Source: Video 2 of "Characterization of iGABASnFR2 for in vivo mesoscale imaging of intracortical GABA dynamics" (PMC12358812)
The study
The authors test the fluorescent sensor iGABASnFR2, which reports extracellular GABA, by wide-field imaging of the dorsal cortex of head-fixed C57BL/6 mice across sensory stimuli, brain states and a drug that blocks GABA reuptake.

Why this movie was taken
It belongs to the sensory stimulation set (whisker, hindlimb, forelimb, visual) under 1% isoflurane. The sensor was delivered by systemic AAV injection. A piezoelectric actuator gave a single 300-ms tap to one hindlimb; responses in this set are averages of 40 trials. Both hemispheres are seen from above through a bilateral window; the white disc marks bregma, and arrows show anterior (A) and lateral (L). Colour shows the sensor signal, presumably ΔF/F after correction for blood signals, from -0.01 (black) through blue, green and yellow to 0.1 (red/white). Imaging was at 40 Hz per channel; the printed clock runs from 0.00 to 7.97 s. The moment of the tap on this clock and the side stimulated are not stated. Scale bar 2 mm.

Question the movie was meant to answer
Does the extracellular GABA signal change across the cortex around a hindlimb tap, and if so where, when and for how long?

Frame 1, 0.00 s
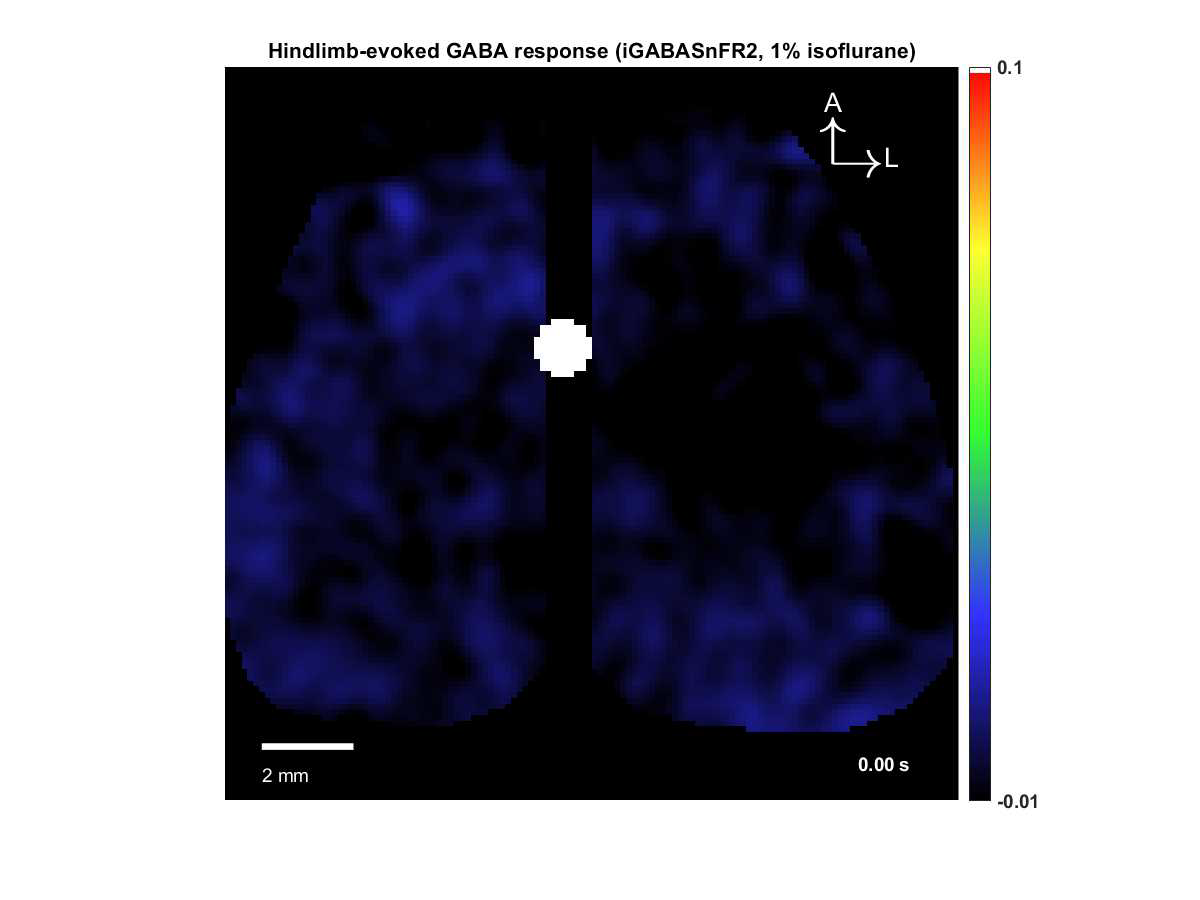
The dorsal cortex of both hemispheres is close to its GABA baseline, with no focal response where the hindlimb is represented. Here inhibitory interneurons release GABA, which acts on synaptic and extrasynaptic receptors until it diffuses away or is taken up by transporters on neurons and astrocytes. iGABASnFR2 brightens when it binds GABA outside cells, so each point reports the local balance of release and clearance, pooled over many cells and mostly superficial layers.

A hindlimb tap normally travels through the dorsal column pathway and thalamus to the opposite primary somatosensory cortex, whose hindlimb area lies close to the midline, near bregma. Thalamic axons there excite pyramidal cells and, strongly, parvalbumin interneurons, so feedforward inhibition should follow within milliseconds. The movie asks whether that release raises extracellular GABA, and how far and for how long.

For now the sensor shows only weak patches near zero, slightly higher in the left frontal cortex. A broad area of the right hemisphere, lateral and posterior to bregma, sits at or below the scale's floor. That could be slightly lower GABA, but residual ongoing activity under isoflurane, noise left after averaging or imperfect blood correction could equally explain it. Nothing yet identifies the stimulated side.

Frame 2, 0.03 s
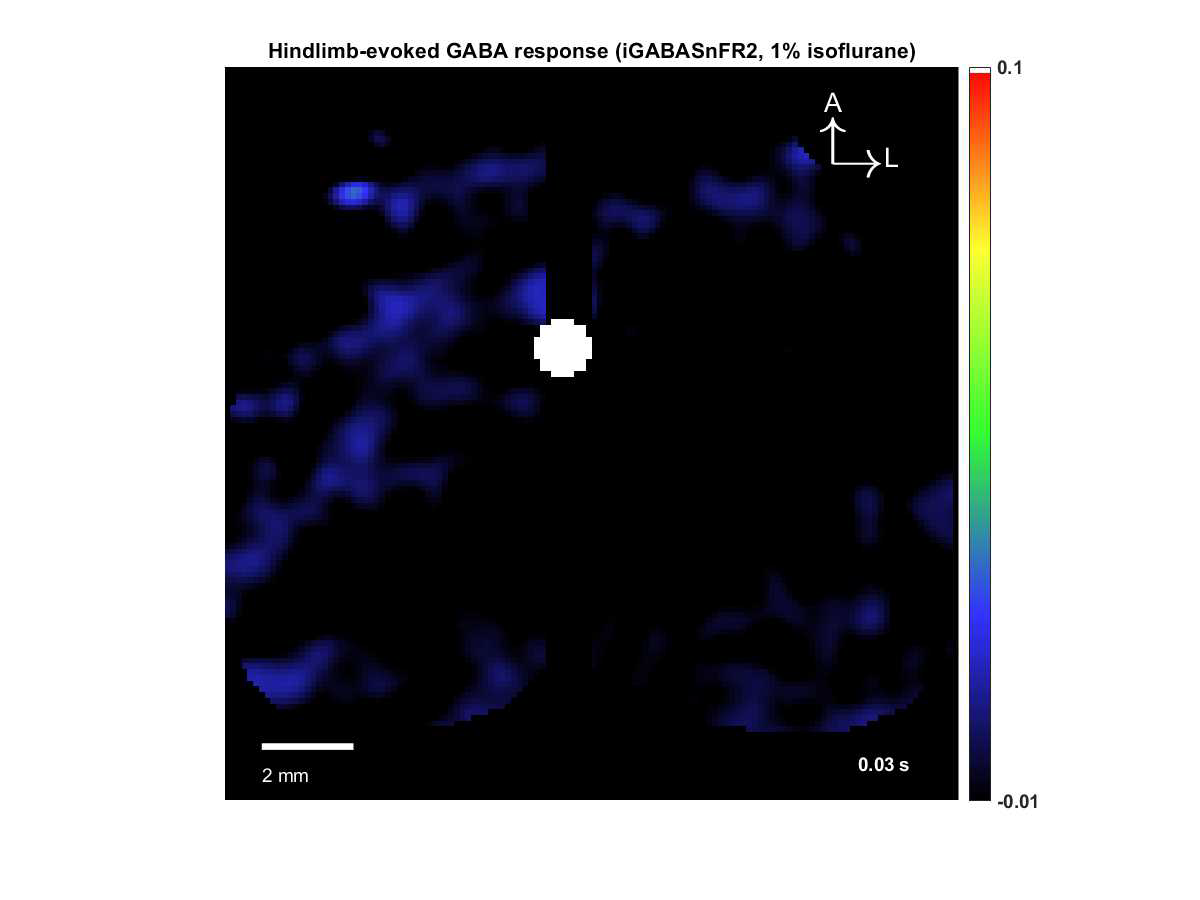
The cortex still shows no hindlimb response. Instead, the sensor signal slips to or below the scale's floor across most of both hemispheres within about 25 ms, leaving weak patches in left frontal and lateral cortex and along the front and back margins. A tap-driven volley should first raise GABA locally, in the hindlimb area of one hemisphere, and no such rise is seen.

A true fall in GABA would need less interneuron release while transporters keep clearing it. Isoflurane can synchronise pauses in cortical firing, but 40-trial averaging should dilute those not locked to the tap. A drop this small and abrupt, shared by both hemispheres and falling on the very first step of the recording, is more simply an edge effect of temporal smoothing or filtering: the first frame looks artificially even, and local contrast builds up over the next few. The first frames of the study's forelimb and visual recordings gain contrast in the same way.

This weakens the idea that the low right-sided area marked a local GABA deficit, since most of the cortex now looks the same. The floor hides how far the signal fell.

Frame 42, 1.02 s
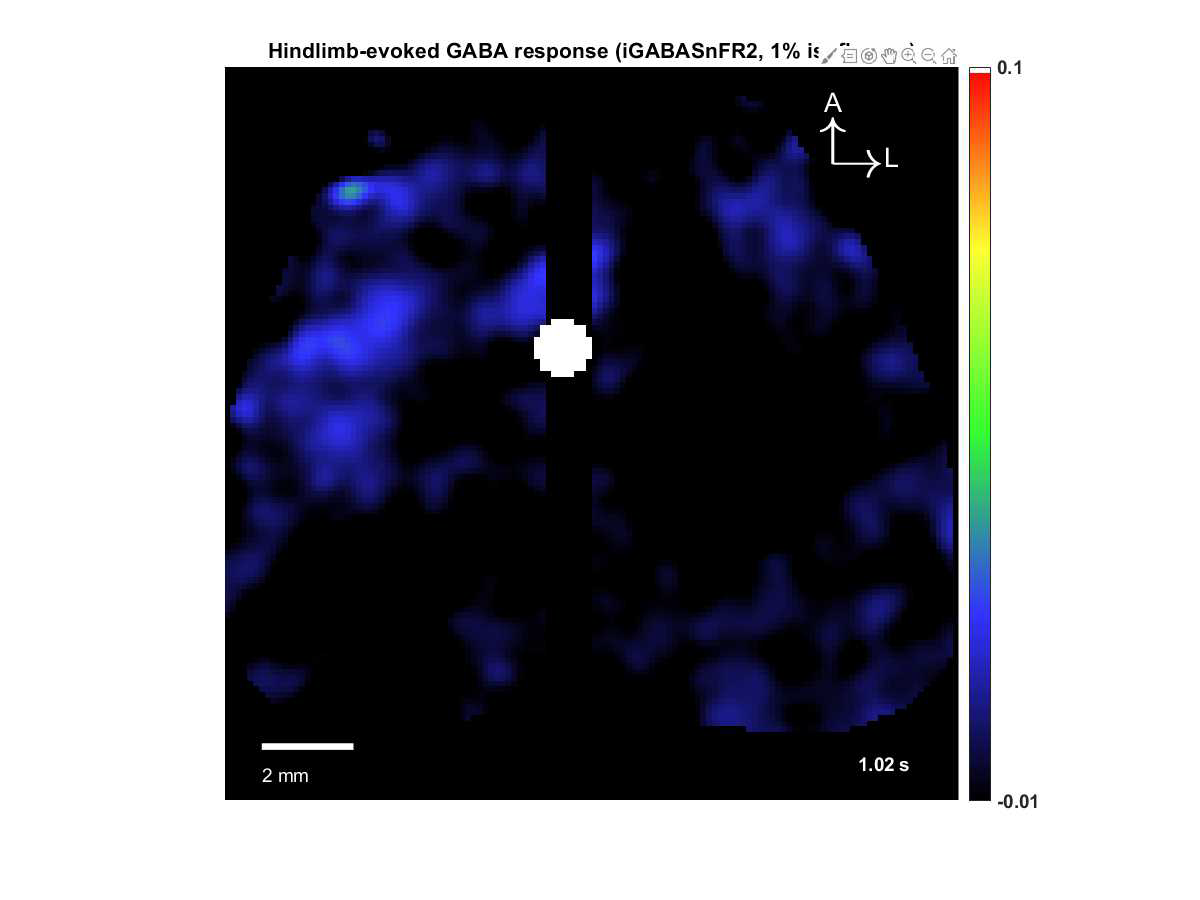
The cortex still shows no recognisable tap response; extracellular GABA is probably just fluctuating around baseline. Over this second, the sensor signal in left lateral sensorimotor cortex nearly vanishes, returns by 0.53 s, fades, and is back at 1.02 s along with weaker frontal and posterior patches on both sides. A single hindlimb volley should instead produce one rise centred on one hemisphere's hindlimb area, then a decline as transporters and diffusion clear the GABA.

Interneurons firing with the slow up and down states common under isoflurane could make GABA wax and wane, but averaging should dilute rhythms not locked to the tap, so shared baseline noise remains at least as likely. The left frontal spot never moves, which suggests a local vessel or uneven correction rather than a travelling signal.

Central right cortex stays at the floor even when the left recovers, so I dismissed its asymmetry too readily, though a fixed baseline offset explains it as well as lower GABA.

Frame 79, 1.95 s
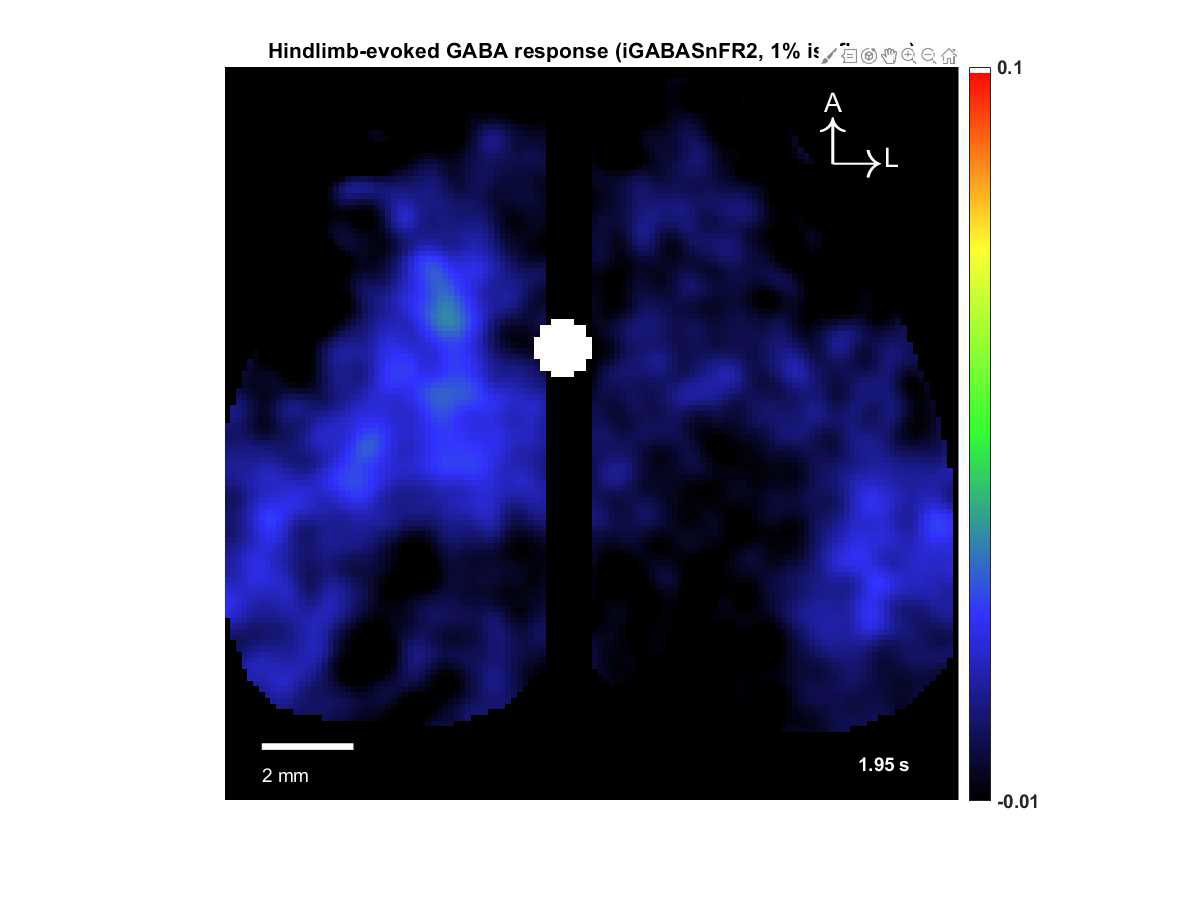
The cortex shows no tap response, and nothing on screen has marked a tap. Weak bilateral swings continue instead: the sensor signal is nearly gone at 1.18 s, spreads widely at 1.32 s, recedes, returns at 1.65 s, almost vanishes at 1.80 s and is back at 1.95 s. Swings this slow are too slow for the heartbeat, which runs at 430–480 beats per minute in mice under about 1% isoflurane (PMC7317444). Breathing, uneven blood correction or a few large spontaneous up states left after averaging could each produce them.

At 1.95 s the signal is strongest in the left hemisphere lateral to bregma, roughly where hindlimb and neighbouring motor cortex lie. Interneurons recruited by a spontaneous up state could be releasing GABA there. However, its peak of about 0.03 is only slightly above the flicker, and a patch of similar strength lay beside the left midline at 1.32 s.

Central right cortex now rises above the floor too, so its earlier low signal was not a fixed deficit.

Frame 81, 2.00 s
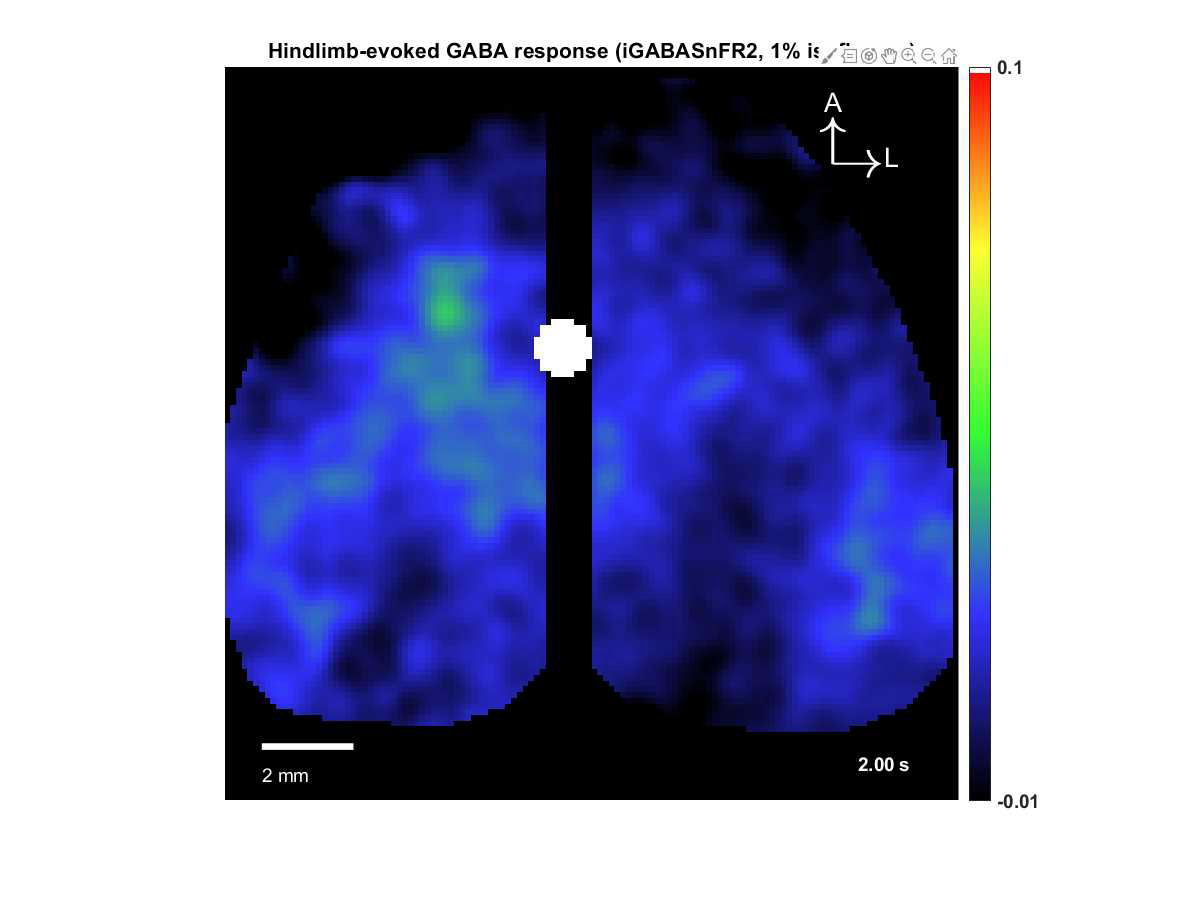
Left sensorimotor cortex may be accumulating GABA in a spontaneous swing: its patch has grown in two steps over 50 ms instead of fading. The sensor brightens first in front of and lateral to bregma, where it then levels off, while the rise fills in backward and toward the midline, across roughly where hindlimb somatosensory cortex lies. An up state recruiting interneurons through local excitation could release GABA faster than it is cleared and produce this sequence. No tap has been marked, so sensory drive has no support.

The right hemisphere climbs by a similar amount, including central areas that started near the floor, and a smaller patch appears beside the midline there. Callosal axons could recruit interneurons on the opposite side, but a nearly simultaneous rise across cortex also fits another shared baseline swing added to a left side that was already higher. The unchanged left–right difference therefore argues against a purely local release.

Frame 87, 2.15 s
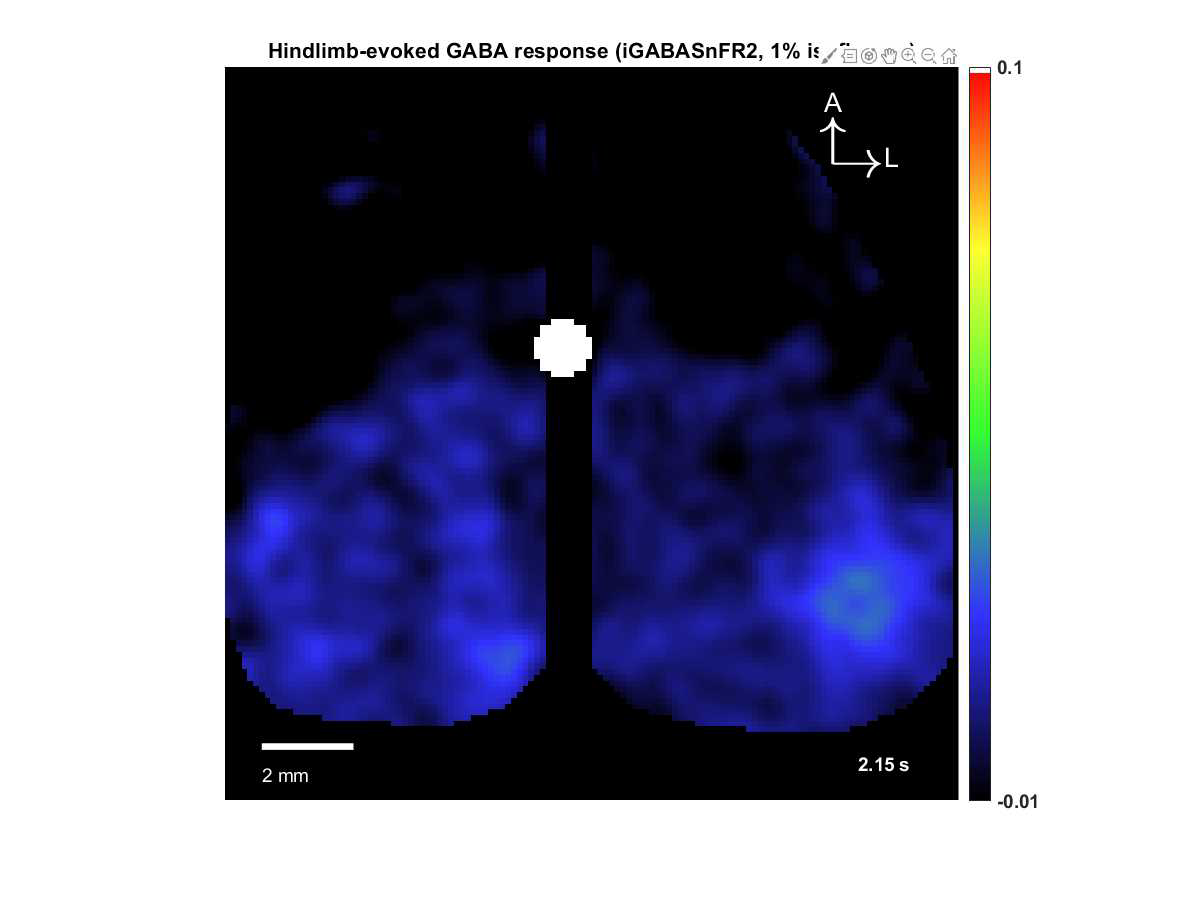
Left sensorimotor cortex does not hold its GABA signal. The patch fades within about 100 ms, first in front of bregma, then in the more posterior part near hindlimb cortex. The smaller patch beside the right midline strengthens until about 2.05 s before fading too. Brief interneuron release followed by clearance could produce such a pulse, as could residual physiological noise; no tap has been marked to drive it.

The decline is not uniform: frontal cortex on both sides drops to the scale's floor while posterior cortex stays slightly above it. This weakens the idea of a single frame-wide offset. In mice under isoflurane, most spontaneous slow waves travel from front to back (PMC9722264), which would fit this order, but spatially uneven blood correction could also do this.

Right posterolateral cortex behaves differently, with its signal gathering into a compact focus that outlasts the rest. It lies well behind hindlimb cortex, inside the territory that visual stimulation activates in the study's visual recording, so lateral visual cortex is its likely site. With no stimulus marked, it is probably spontaneous.

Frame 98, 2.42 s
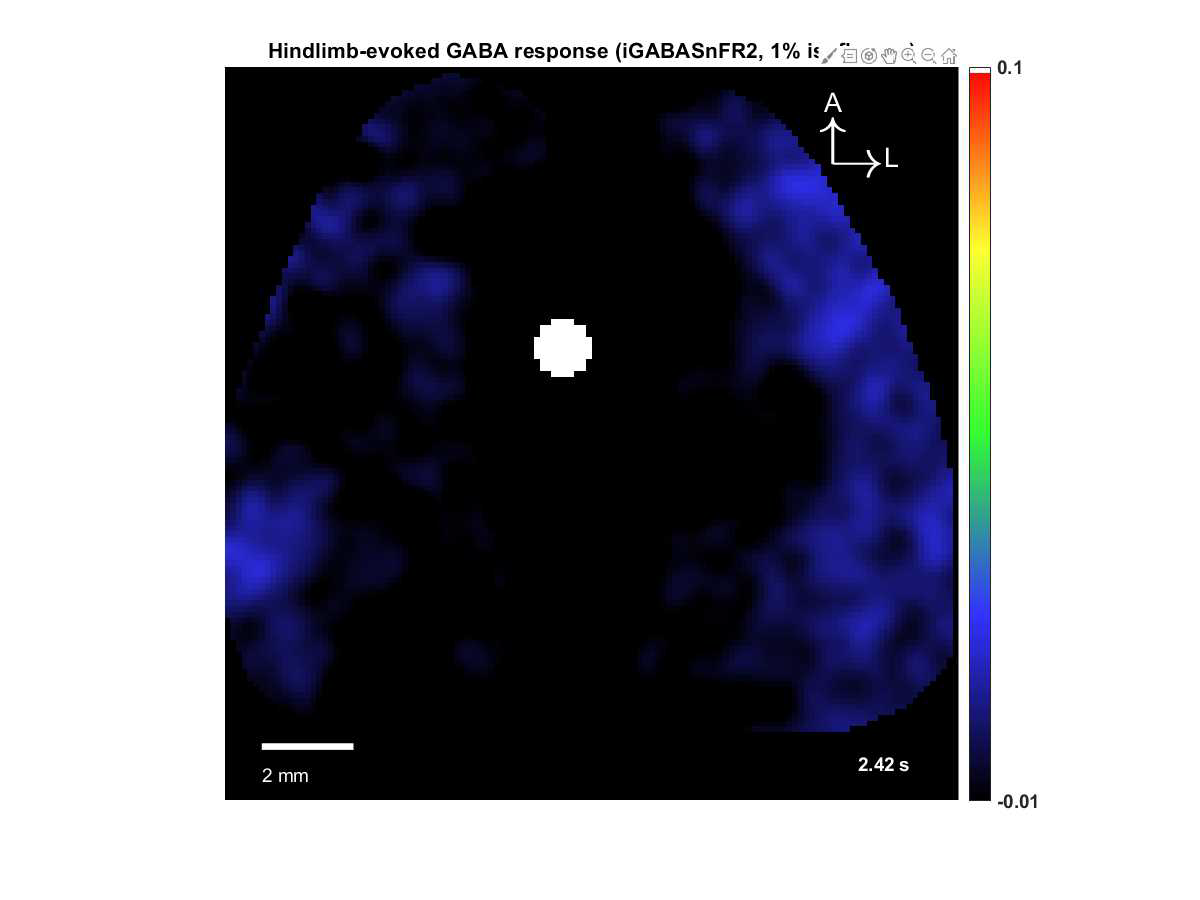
Hindlimb cortex still shows no sustained GABA rise; instead, right posterolateral cortex holds the strongest signal for a moment and then loses it. That focus builds until about 2.25 s, spreads and weakens by 2.33 s, and has dissolved by 2.38 s. A smaller focus in left posteromedial cortex peaks slightly earlier, near 2.20 s. Local interneuron release outpacing clearance, then ending while transporters and diffusion remove the GABA, could produce such pulses. Both lie well behind hindlimb cortex, the right one probably in lateral visual cortex, so spontaneous events left after averaging are the simplest reading. Its peak, near 0.035, is no higher than the left sensorimotor patch reached at 2.00 s.

Between 2.33 and 2.42 s, medial cortex of both hemispheres, including the hindlimb areas, drops to the floor while lateral margins stay above it. Less interneuron release might contribute, but a medial fall shared across the midline also fits imperfect blood correction near large midline vessels.

Lateral frontal cortex had recovered before this medial decline, which weakens my earlier suggestion of a simple front-to-back wave.

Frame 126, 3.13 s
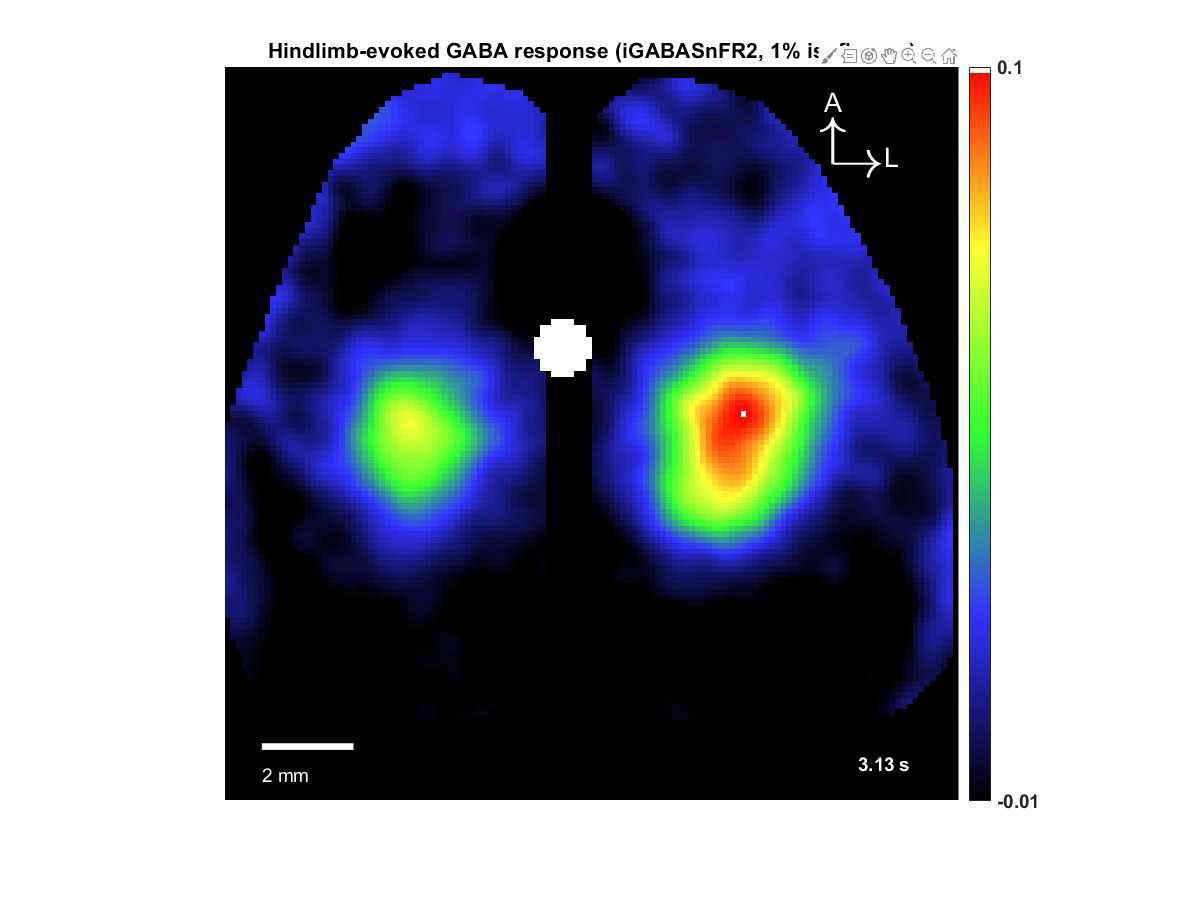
Hindlimb somatosensory cortex now responds to the tap: extracellular GABA rises steeply in two matching foci behind and lateral to bregma. The words "Hindlimb stimulation" appear on the frame at 2.98 s, so the tap probably starts there. The right focus emerges by 3.05 s, when the left is barely detectable, and both are clear by 3.08 s. By 3.13 s the right peak reaches about 0.1 and the left about 0.07, far above the earlier flicker, including the broad frontolateral swing at 2.90 s.

Thalamic input probably drives parvalbumin and other interneurons to release GABA faster than it is cleared. The visible delay of about 75 ms includes conduction from the limb and the sensor's own rise of roughly 40 ms (PMC12999171). The right focus is earlier as well as stronger, which suggests a left-limb tap, with callosal axons then recruiting interneurons in the matching left area. Voltage imaging under the same 1% isoflurane shows this order: hindlimb cortex opposite the limb first, its partner slightly later (PMC6814845). Blood-volume changes develop more slowly, and movement would rarely produce such focal, mirrored peaks.

Posterior cortex stays at the floor, but it was already there at 3.00 s, so this is not evidence of surround suppression. My left-sided patch near 2 s came about a second before the tap and was not a response.

